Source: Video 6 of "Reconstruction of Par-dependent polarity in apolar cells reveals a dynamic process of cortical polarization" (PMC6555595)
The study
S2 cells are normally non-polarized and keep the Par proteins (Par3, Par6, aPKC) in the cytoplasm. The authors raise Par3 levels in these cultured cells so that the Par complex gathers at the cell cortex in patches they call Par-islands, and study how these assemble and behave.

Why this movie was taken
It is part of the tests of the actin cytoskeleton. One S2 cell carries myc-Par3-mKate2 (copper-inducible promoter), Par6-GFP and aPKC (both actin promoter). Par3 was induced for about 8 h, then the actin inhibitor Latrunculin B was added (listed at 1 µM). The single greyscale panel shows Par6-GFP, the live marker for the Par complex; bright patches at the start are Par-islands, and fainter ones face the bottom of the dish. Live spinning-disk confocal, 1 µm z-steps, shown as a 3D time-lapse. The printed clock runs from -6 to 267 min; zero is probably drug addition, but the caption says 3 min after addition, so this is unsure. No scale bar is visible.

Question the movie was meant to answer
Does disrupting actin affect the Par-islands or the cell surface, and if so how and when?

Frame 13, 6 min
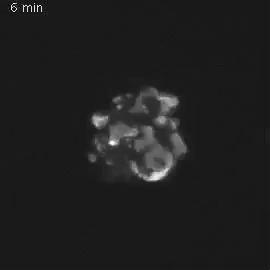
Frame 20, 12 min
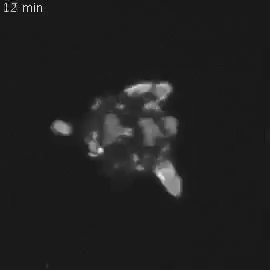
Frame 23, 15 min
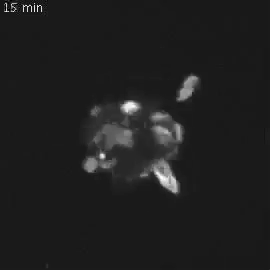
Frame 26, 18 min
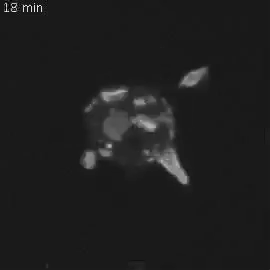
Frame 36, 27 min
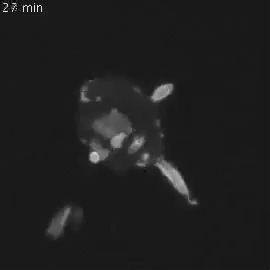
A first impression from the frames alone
Broad Par plates turn into compact rounded shells with bright rims, resembling domain budding once the cortex is lost. Seen: islands begin as long shallow plates following the cell contour. Over the first hour most free-surface islands become rods, ovals and rounded bodies, several with bright rims and dimmer centres (bud, capsule, small ring near the margin), and this form persists to 267 min. Established: in membrane physics, a membrane domain with an energetic cost along its edge can lower that cost by curling into a bud when tension or support falls. Inference: cortical actin may normally hold Par-islands flat, and its loss may reveal edge tension or intrinsic curvature of the Par scaffold. This gives a specific alternative to microtubule pushing for the compact rimmed islands, though not for the long thin finger.

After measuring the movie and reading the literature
Polarity patches curl into compact bodies without actin
In the one drug-treated fly cell filmed, flat patches of polarity protein turned within minutes into outward rods and compact bodies once the actin skeleton was attacked, a change the authors already report and explain by tension in the patches.

The finding rests on one Latrunculin-treated cell, with 36 distinct images. There is no vehicle control, membrane marker, tubulin marker or z-section, so cause and closed-shell structure cannot be tested here. One test that could be run went against the reader: bright rims are not specific to the drug. A two-edged profile appears in 47 of 68 object-views at 27-72 min, but also in 5 of 8 before the drug and 36 of 52 in undrugged Video 3. The paper's own undrugged islands are ring-like or a meshwork.

The change of form itself is real in this cell. Islands begin as thin arcs on the contour. By 6-12 min the outline is lumpy and a cone points outward; by 27 min a finger and a capsule stand out. Aspect ratio falls from 3.15 to about 1.6-1.7 and solidity rises from 0.75 to about 0.88, though rods and the finger raise aspect ratio again at 16-45 min. None of three undrugged movies shows outward capsules or fingers.

The best rimmed case is one capsule lying in profile outside the cell, two-edged at 16 of 16 time points from 27 to 72 min. Its contrast is weaker than a simulated thin shell. A curled or hollow coat is plausible; a bud is not shown.

The reader treated the finger as separate. The single finger bends and shortens between 42 and 48 min and becomes the lower-right rimmed body. Its isolated signal is similar before and after, but intermediate values run higher because neighbours touch. The dish-facing island stays broad to 84 min, then becomes irregular and ring-like. Island-free membrane also forms a pointed protrusion, which keeps general cortex failure open as a rival.

The favoured explanation, inferred, is that the Par scaffold tends to contract or curve and the cortex resists it. Edge tension, surface tension and built-in curvature cannot be told apart.

The source paper already reports this. It says Latrunculin made islands spherical with protrusions, shows this cell in Figure 13E, and proposes that lost cortical elasticity lets island surface tension form a bowl or sphere that bends the membrane outward. It measured higher island curvature without drug. The nearest other paper opened found neuroblast membrane domains unaffected by Latrunculin A apart from their movement. What remains is a rough time course and one finger-to-body change.

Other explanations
Probabilities overlap.
(a) General cortex weakening or blebbing that carries islands passively: 30%. For: island-free membrane protrudes too. Against: its protrusion is a broad pointed veil, not a capsule; n of 1, weakly labelled.
(b) Microtubules pushing, mainly for the finger: 25% as contributor. For: straight, thin, about 60 px. Against: same coat profile as the capsule, and it ends as a compact body (1 of 1). Untested: no tubulin channel or drug.
(c) Rims come from flat ring-like or edge-bright islands, not shells: 45% for any given rim. For: 36 of 52 undrugged object-views pass the same test; ring-like islands in Figure 5E; contour-like meshwork in Figure 10. Against: the capsule lies in profile outside the cell at 16 of 16 time points.
(d) Solid condensate clumps with display effects: 25%. Contrast is far below an ideal shell.
(e) Viewing angle or cell rotation as whole cause of compaction: 15%. The cell moves between time points, but protrusions persist at the margin.
(f) Fusion of islands: contributes; bodies touch and separate at 60-90 min.

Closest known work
Nearest: PMC6555595 (source, passages and figures opened): same observation and essentially the same mechanism, worded as surface rather than edge tension. Left over: a rough time course and the finger-to-body change, n of 1.
PMC8174105 (passages opened): in neuroblasts Latrunculin A halts membrane domains, which persist and were 'unaffected' (n = 15), and aPKC patches on them persist; no curling in the passages read. Differs: normal Par levels, other cell type.
PMC7211019 (passages opened): Par phase separation; suggests amorphous S2 islands arise from Par3 overaccumulation; my Latrunculin word search gave no hit.
PMC8315427 (passages opened): review of liquid phases budding slack vesicles and competing nanotubes; same physics class, no cortex in the passages read.
PMC6524966 and PMC5429089: abstracts in search only; actin-driven Par patch coalescence, and actin cortex acting on lipid domains.

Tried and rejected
Rim as a drug-specific feature: rejected, since the same test fires in undrugged Video 3 and before the drug. My earlier claim that the dish-facing island stays flat was narrowed: it stays broad to 84 min, then becomes irregular or ring-like. My earlier claim of conserved finger signal was narrowed because of 64,000-83,000 values in intermediate frames. My earlier statement that bare membrane does not protrude was corrected. Capsule tracking before 27 min and at 75, 81 and 237 min picked other or merged bodies. The frame-36 dish-island rim value came from an overlapping neighbour. Simulated solid and shell were the rim-test controls. A search on S2 microtubule protrusions returned nothing relevant.

